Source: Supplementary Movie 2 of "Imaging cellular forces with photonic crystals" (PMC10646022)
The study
The authors build a soft hydrogel (about 20 kPa, 24 µm thick) containing regularly spaced silica nanoparticles, whose reflected colour depends on its local thickness. Cells grown on it are imaged in reflected white light with a colour camera to map vertical forces without a force-free reference image.

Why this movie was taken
It is the original, unprocessed colour recording of a sheet of primary neonatal rat heart muscle cells (mainly ventricular), cultured for 7 days on the collagen-coated gel, with no drug treatment described. There is no fluorescent label: the colour comes from the gel. A shift towards blue means the gel is pushed down; a shift towards yellow or red means it is pulled up. Single panel, with black bars at the sides. The text gives a 20 s recording at 19.06 frames per second; the file repeats some frames. It was probably taken with a 10× objective; no scale bar or clock is visible in the frames supplied, and the exact field size is uncertain.

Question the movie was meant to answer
Does the gel colour under the cell sheet change over time, and if so where, how often, and how similarly across the field?

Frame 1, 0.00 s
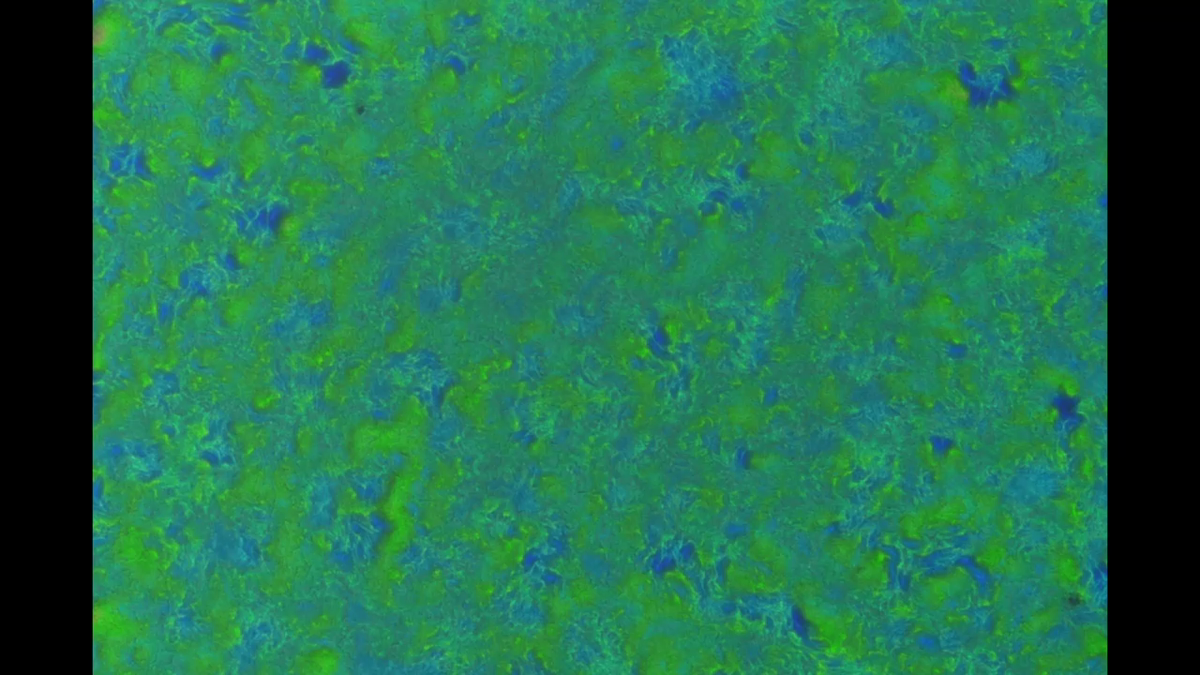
A sheet of neonatal rat heart muscle cells, mostly ventricular and a week in culture, is gripping a soft collagen-coated gel that works as its force sensor. In such cells generally, an action potential lets calcium in and triggers more calcium release from internal stores; myosin then pulls on the actin of the sarcomeres until the calcium is pumped away. Gap junctions pass excitation between neighbours, so a connected sheet can beat together without nerves. Each cell's force reaches the gel through integrin adhesions, and because contractile pull is tilted as well as sideways, it can lift the gel at some sites while pressing it down at others. The recording asks whether this load rises and falls, and where and how synchronously.

In this frame the sheet bears on the gel unevenly: small, strongly compressed pits, several right beside raised patches, are scattered through a moderate background, with finer, wispy relief between them. The paired pits and lifts fit cells or clusters pulling up at their adhesions while pushing down nearby, perhaps under the cell body. Some of this pattern could be resting tension or uneven gel thickness, and one frame cannot show whether the cells are relaxed or contracting. Only change over time will separate beating from this standing pattern.

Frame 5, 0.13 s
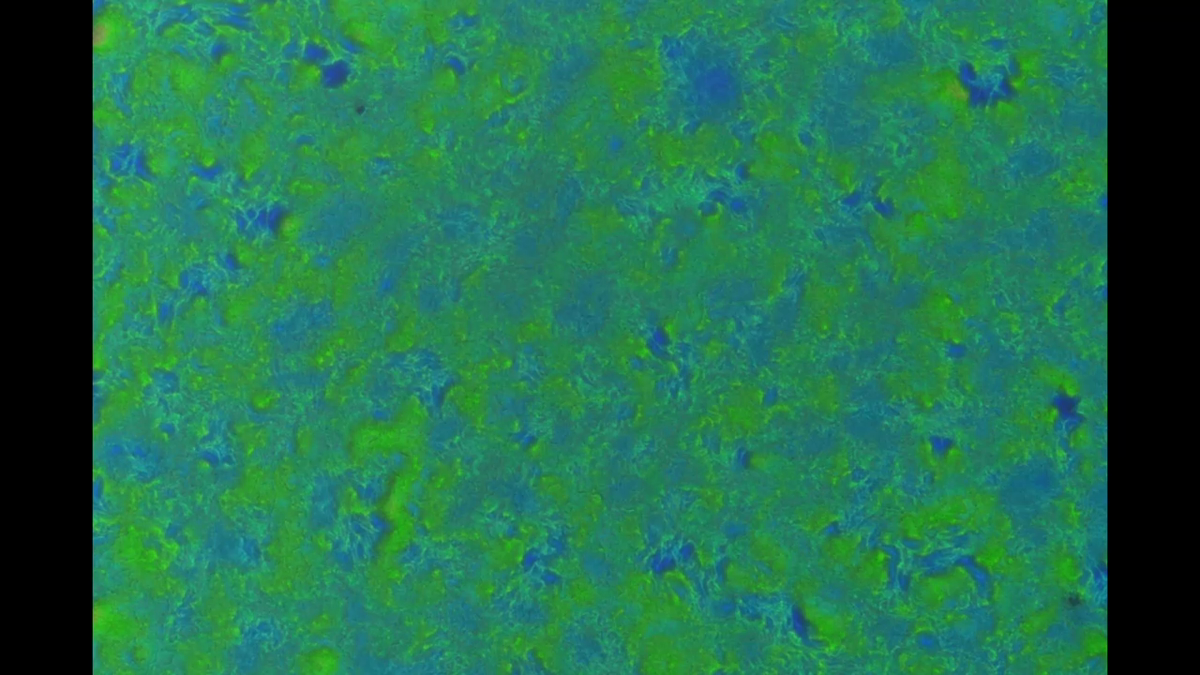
The sheet is contracting: within about 0.1 s, the gel is pressed down further in broad, soft-edged patches, clearest under the upper centre, near the lower right edge and toward the lower left, while raised areas between them lift more. Opposite shifts side by side argue against a change in lighting or focus and fit cells hauling up at some adhesions while pressing down elsewhere.

This speed fits calcium release switching on myosin, though calcium is not measured here. The contraction had already begun at 0.00 s, and not equally: cells near the lower edge, left of centre, were about half loaded while those along the upper edge had barely started. The sheet as a whole is about 70% loaded by 0.07 s and nearly at its plateau by 0.13 s. Such an order suggests excitation spreading from cell to cell, probably through gap junctions, but one upstroke cannot separate it from sites that simply stiffen at different rates or from line-by-line camera readout.

The small, deepest pits barely change, so they probably reflect standing tension or gel relief. Relaxation must follow to confirm a beat.

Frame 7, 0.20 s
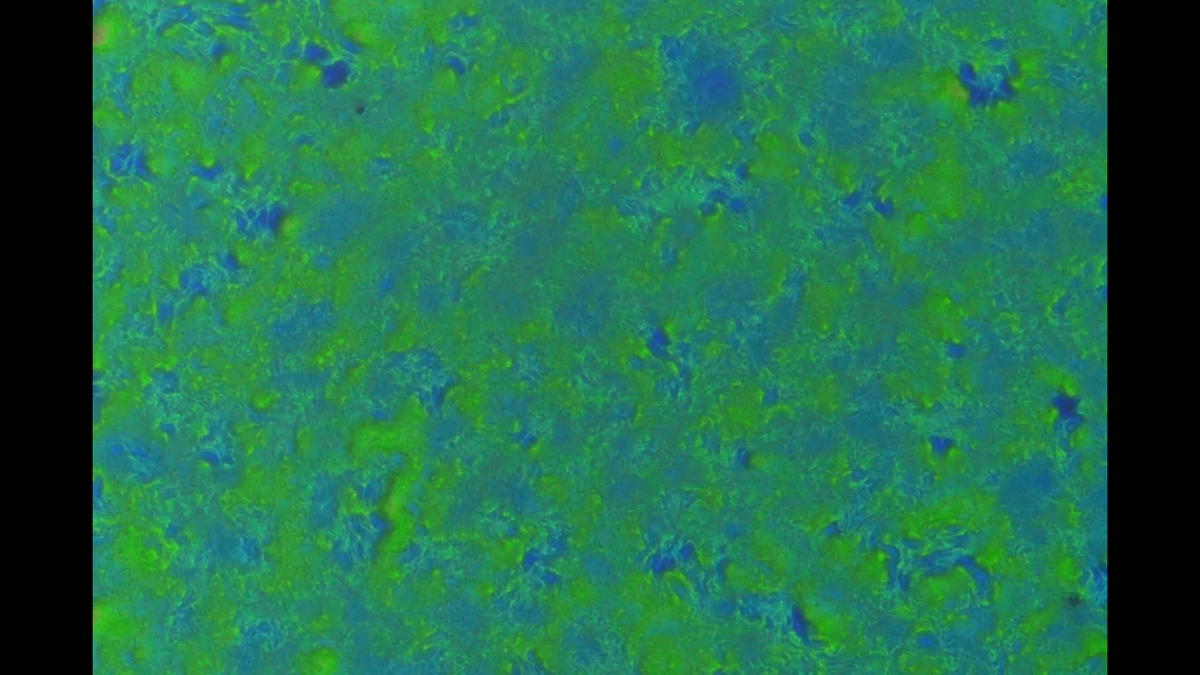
The sheet is holding its load near the peak of the contraction, neither pulling harder nor letting go to any clear extent. The broad compressed patches under the upper centre and near the lower right edge stay pressed down, and the lifted areas beside them stay raised; any differences from 0.13 s are too slight to call the start of relaxation.

A fast rise followed by a brief hold is what a heart-cell twitch should look like. Calcium has probably passed or is near its peak, and enough myosin heads remain attached to actin to balance the gel's elastic recoil while calcium pumps begin to clear the cytosol. Neonatal rat heart cells typically take a few tenths of a second to contract and relax, so relaxation could soon follow. The hold spans only one or two camera exposures, so it cannot rule out a slower, sustained shift in tension.

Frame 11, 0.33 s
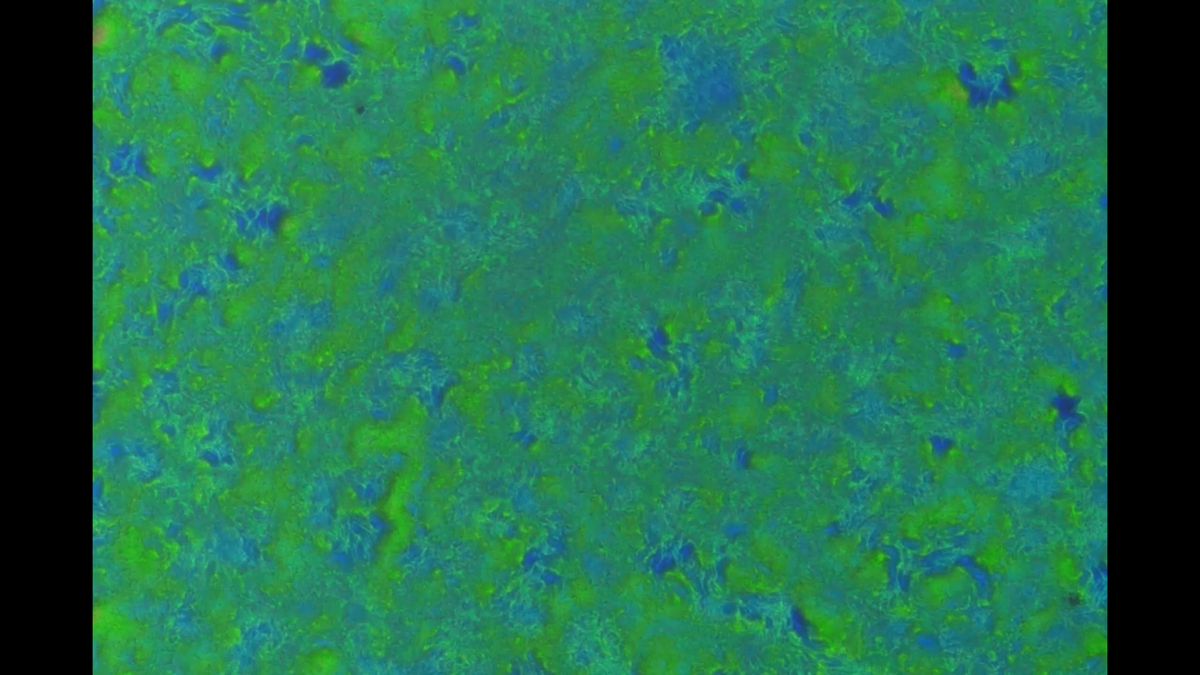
The sheet is relaxing: after holding its load through 0.27 s, it has let go of more than half of it by 0.33 s. The broad compressed patches near the lower right edge and in the upper centre become paler and less continuous as finer relief re-emerges within them, and several raised areas on the right side sink back toward the background. Losing compression and lift together fits falling contractile force across the sheet, and makes a slow, sustained shift in tension less likely.

Underneath, calcium is probably being pumped back into the sarcoplasmic reticulum by SERCA and out of the cells by sodium-calcium exchange. Thin filaments then switch off, myosin heads detach, and the elastic gel recoils, helping to re-stretch the cells.

The cells do not let go at the same instant. Those near the lower edge keep only about 15% of their load at 0.33 s, while those near the upper edge still bear about 65%. That is the order in which they took up load, as expected if coupled cells fire, and so relax, in sequence. The compression left in the upper centre is therefore late release. The small, deep pits persist, strengthening the view that they are standing tension or gel relief. A second twitch is needed to show rhythm.

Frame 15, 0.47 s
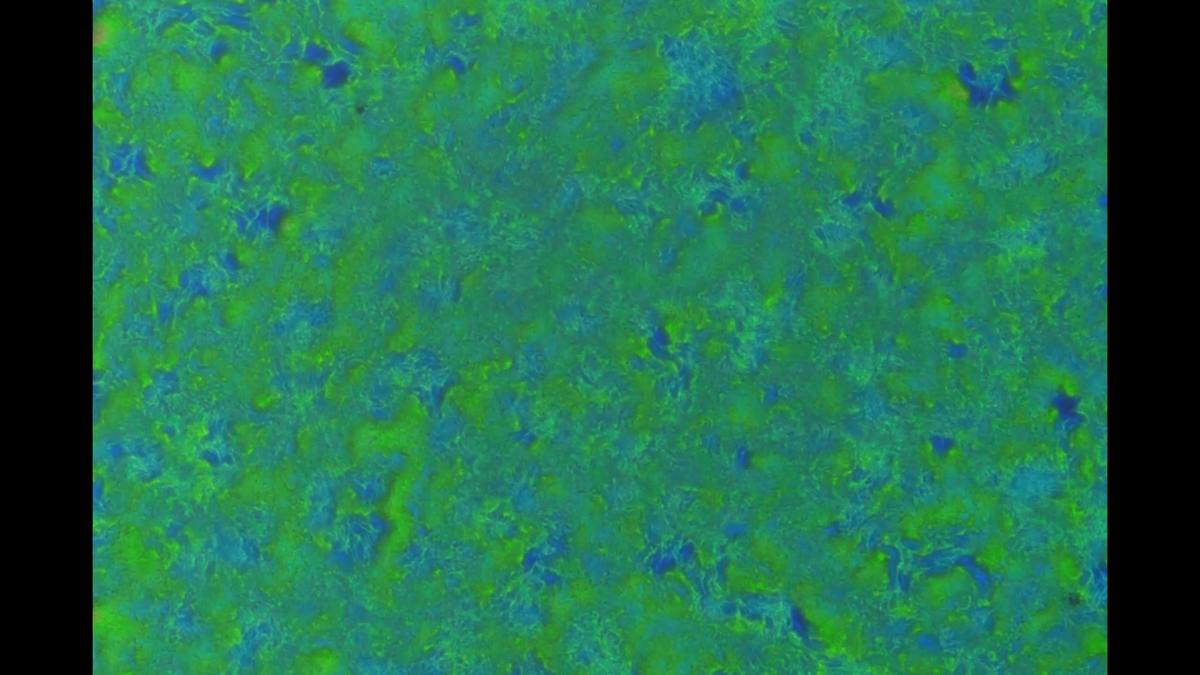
The sheet is finishing its relaxation and settling into a low-load state. Most of the remaining release comes by 0.37 s: the broad compressed patch in the upper centre pales and breaks into fine relief, and similar texture sharpens elsewhere. Only slight changes follow by 0.47 s, so unloading slows to a plateau. Upper-centre compression left at 0.33 s was therefore partly unfinished relaxation, though some persists here.

A tapering release is expected as SERCA and sodium-calcium exchange probably bring calcium back to its diastolic level, leaving few myosin heads attached. Rise, brief hold and release together take roughly 0.3 to 0.4 s, plausible for one neonatal rat twitch.

The deep pits and their raised rims remain, as does the fine relief, so the sheet does not return to a flat gel. Resting tension, perhaps including steady pull from non-muscle cells, could maintain this pattern, but uneven gel thickness remains possible. No second contraction is visible yet.

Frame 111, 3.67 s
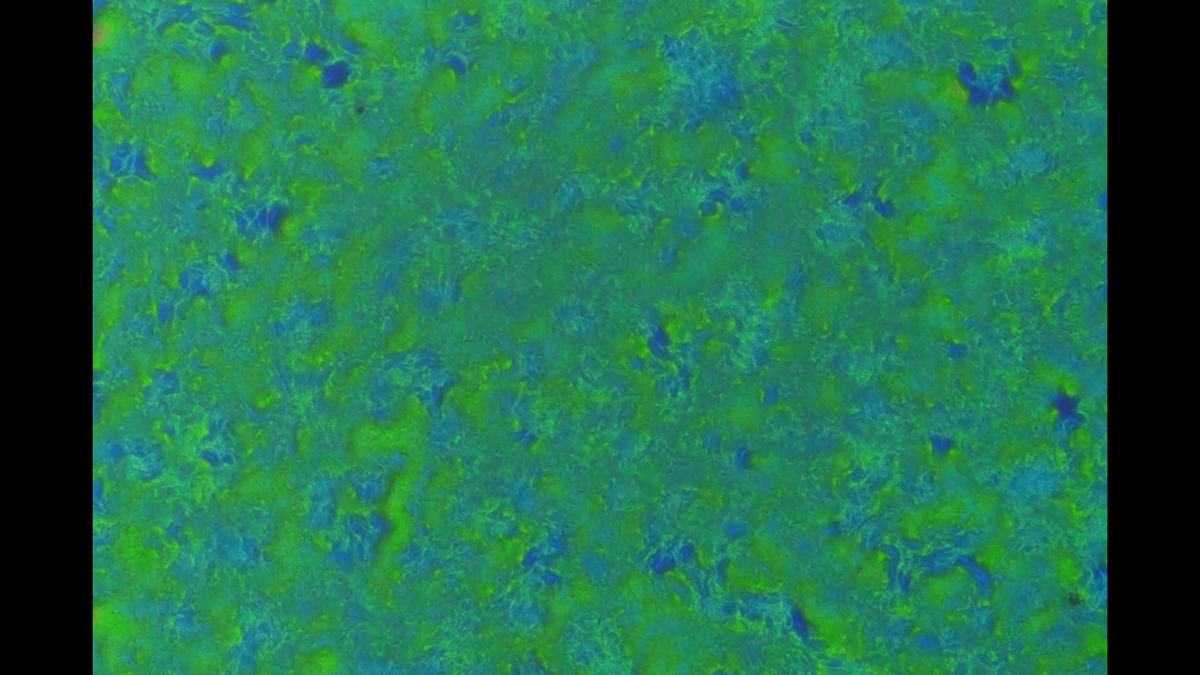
The sheet is beating, not just twitching once: it contracts seven more times in this interval, about every 0.45 s, and each beat reaches the same load and returns to the same low-load state. In the last of these, the gel is near rest at 3.20 s, but by 3.27 s the cells again compress the upper centre and the area near the lower right edge, while raising neighbouring sites. They hold the load through 3.47 s, release most of it by 3.53 s and are close to rest at 3.67 s, just before the next beat.

The same sites load each time, probably because sarcomeres, adhesions and cell-cell junctions stay in place while calcium rises and falls. The unchanged pits and fine relief show no detectable build-up of resting tension.

The rate is about 2.2 beats per second, close to the 129 beats per minute reported for confluent, spontaneously beating neonatal rat heart cells (PMC3440323). No pacing is described, so spontaneously firing cells probably trigger the sheet. At 3.53 s the upper edge again holds load that the lower edge has lost, so the order of release repeats. That supports spread from one side, although no pacemaker site can be named.

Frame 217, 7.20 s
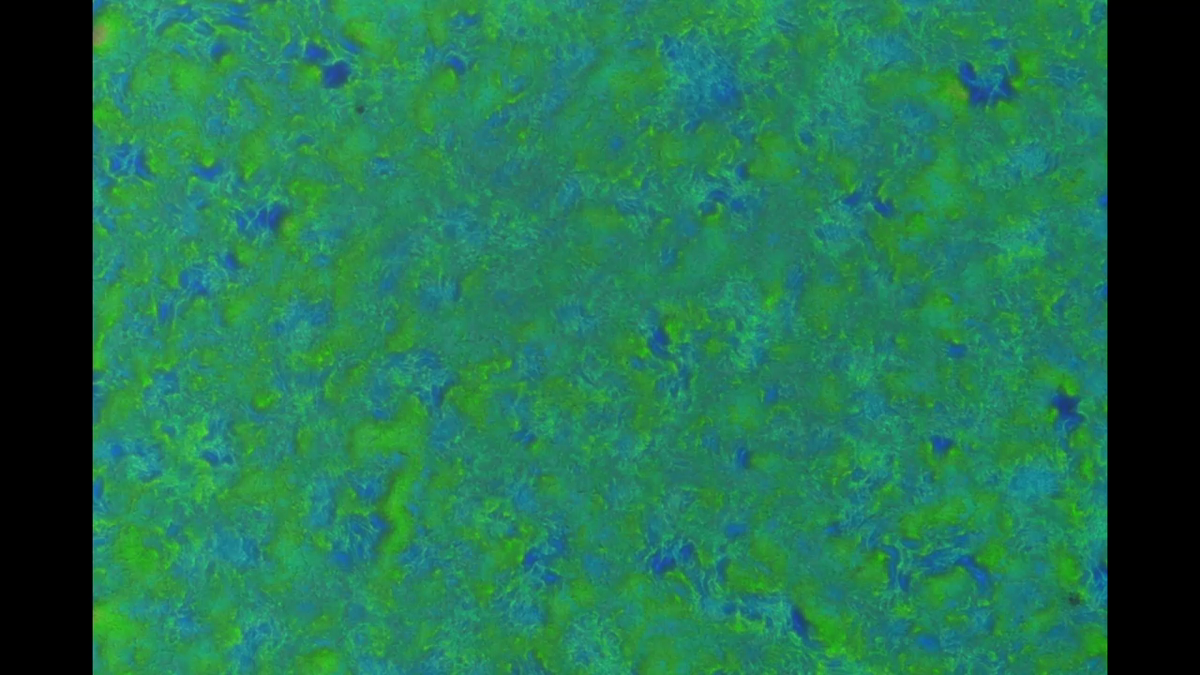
The sheet is still beating with the same pattern, and nothing suggests fatigue, lost adhesion or rising resting tension. The cells contract eight more times here without a pause or extra beat. In the last of these, the upper centre and the area near the lower right edge, at rest at 6.80 s, are a little over half loaded by 6.87 s. The cells reach full load by 7.00 s, hold it until at least 7.13 s and have released essentially all of it by 7.20 s, leaving the gel at its usual low-load state.

Contractions reach half their load near 0.04, 3.24 and 6.86 s, and the beats between keep the same interval of about 0.45 s. At that rate the cells bear load for well over half of each cycle, so calcium is probably cleared just in time for the next release.

Some raised flanks beside the standing pits on the right lift further during the beat while the pits barely change. Contracting cells probably pull through adhesions there, whatever formed the pits.

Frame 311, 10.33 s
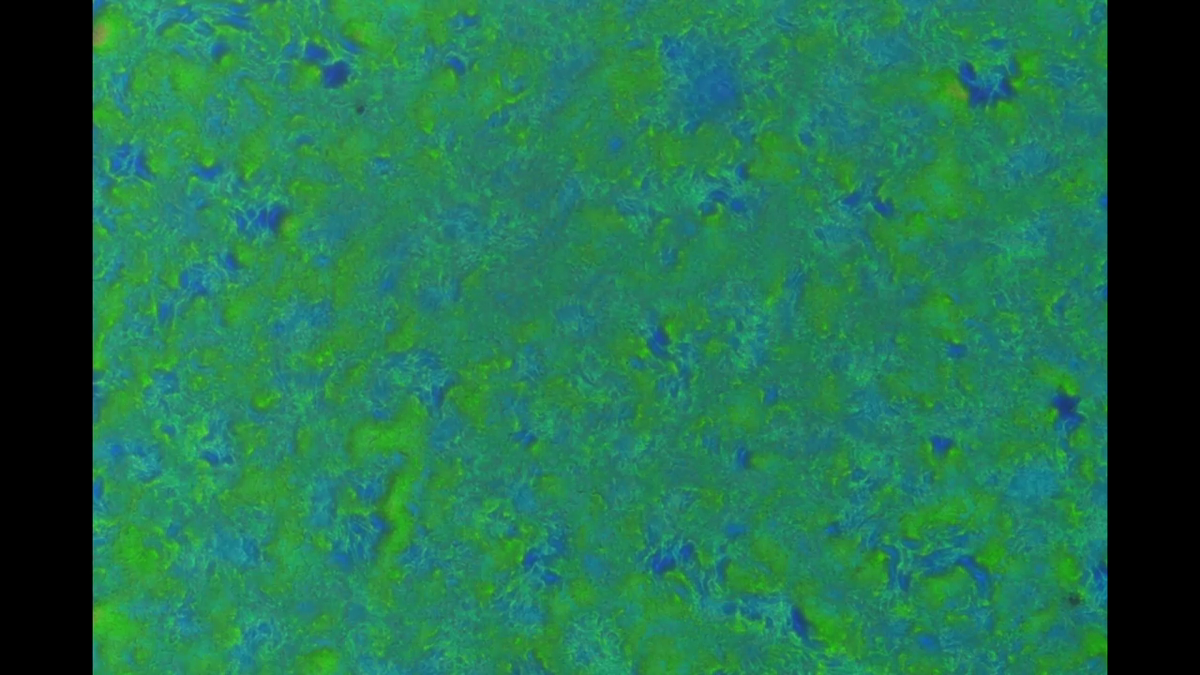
The sheet keeps its rhythm and its mechanical pattern through seven more beats. In the last, the cells leave the gel in its familiar low-load state at 9.87–9.93 s, start pressing down the upper centre and the right side near 10.00 s, and reach a plateau by about 10.13 s that lasts until about 10.27 s. By 10.33 s they have released about 60% of the load overall, but unequally: the lower edge is almost unloaded while the upper edge and upper centre still bear about two-thirds. The compression left in the upper centre is therefore later release there, not rising resting tension.

No beat is dropped or added in the interval, so the trigger is probably a steady automatic source. The short rest of about 0.1 s before contraction suggests calcium has time to fall and the cells to repolarise. Nearly the same order of release was seen at 0.33 s, which fits excitation that enters this part of the sheet from the same side each time.

On the right, a raised patch beside a standing pit lifts as the gel around it sinks. With almost no inertia at this scale, upward and downward forces should largely balance, so contracting cells that pull up at adhesions must push down nearby.

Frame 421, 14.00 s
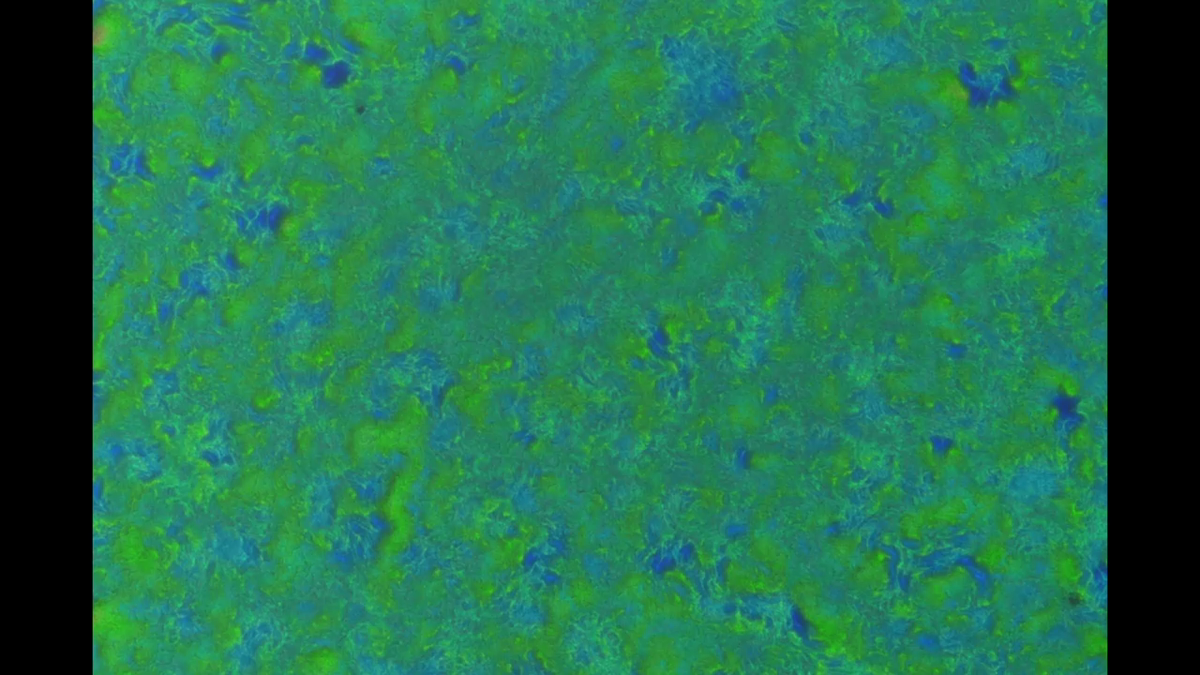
The sheet is still beating steadily, and its contractile state has not visibly changed. Eight beats occur in this interval, evenly spaced by about 0.45 s and equal in strength. The cells finish letting go of one beat between 13.53 and 13.60 s, start the next near 13.65 s, compress the upper centre and broad areas on the right, and reach full load by 13.80 s. They hold that load through 13.93 s and shed most of it by 14.00 s.

The rhythm has no dropped, extra or clearly early beat. A single dominant trigger, probably spontaneous pacemaking spread by gap junctions, explains this better than independently firing cells. The lower part of the sheet again lets go before the upper part at 13.53 s.

The load changes quickly at both ends of a longer plateau. Sustained calcium probably keeps myosin engaged through the hold; immature rat and mouse heart cells generally depend more than adult cells on calcium entry through the surface membrane, because their sarcoplasmic reticulum is less developed (PMC11432613). The standing pits persist and the same sites unload, so there is no visible sign of fatigue, detachment or rising resting tension.

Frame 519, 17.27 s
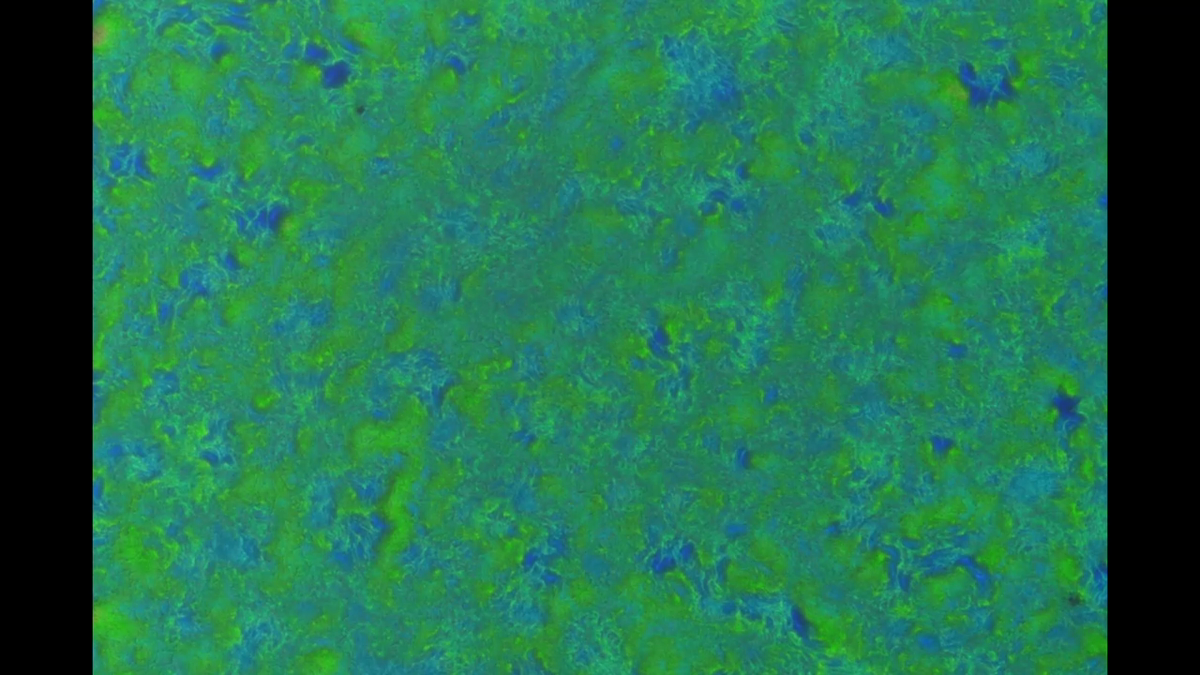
The sheet has kept beating without visible loss of force or change of rhythm, through seven more beats about 0.45 s apart. The gel is near rest at 16.80 s, the cells load it in the upper centre and on the right by 16.93 s, hold full load through 17.07 s, shed most of it by 17.20 s and are close to rest at 17.27 s.

Two moments catch the sheet out of step with itself. At 16.87 s, cells near the lower edge, left of centre, are about 70% loaded, while the upper centre and the right-hand patch are only about 40% loaded. At 17.13 s, the lower edge has lost about half its load while the upper edge still bears all of it. The lower cells lead the upper ones by roughly 15–30 ms, less than one camera exposure, and do so in every beat of this interval. Shared rhythm with a small repeated delay is what gap junctions spreading one trigger should give; line-by-line camera readout could add to the delay.

Release is about as abrupt as loading. Repolarisation probably ends calcium entry while SERCA clears the cytosol; as myosin heads detach, the gel's recoil helps re-lengthen the cells. The standing pits persist, so adhesions and resting tension appear stable.

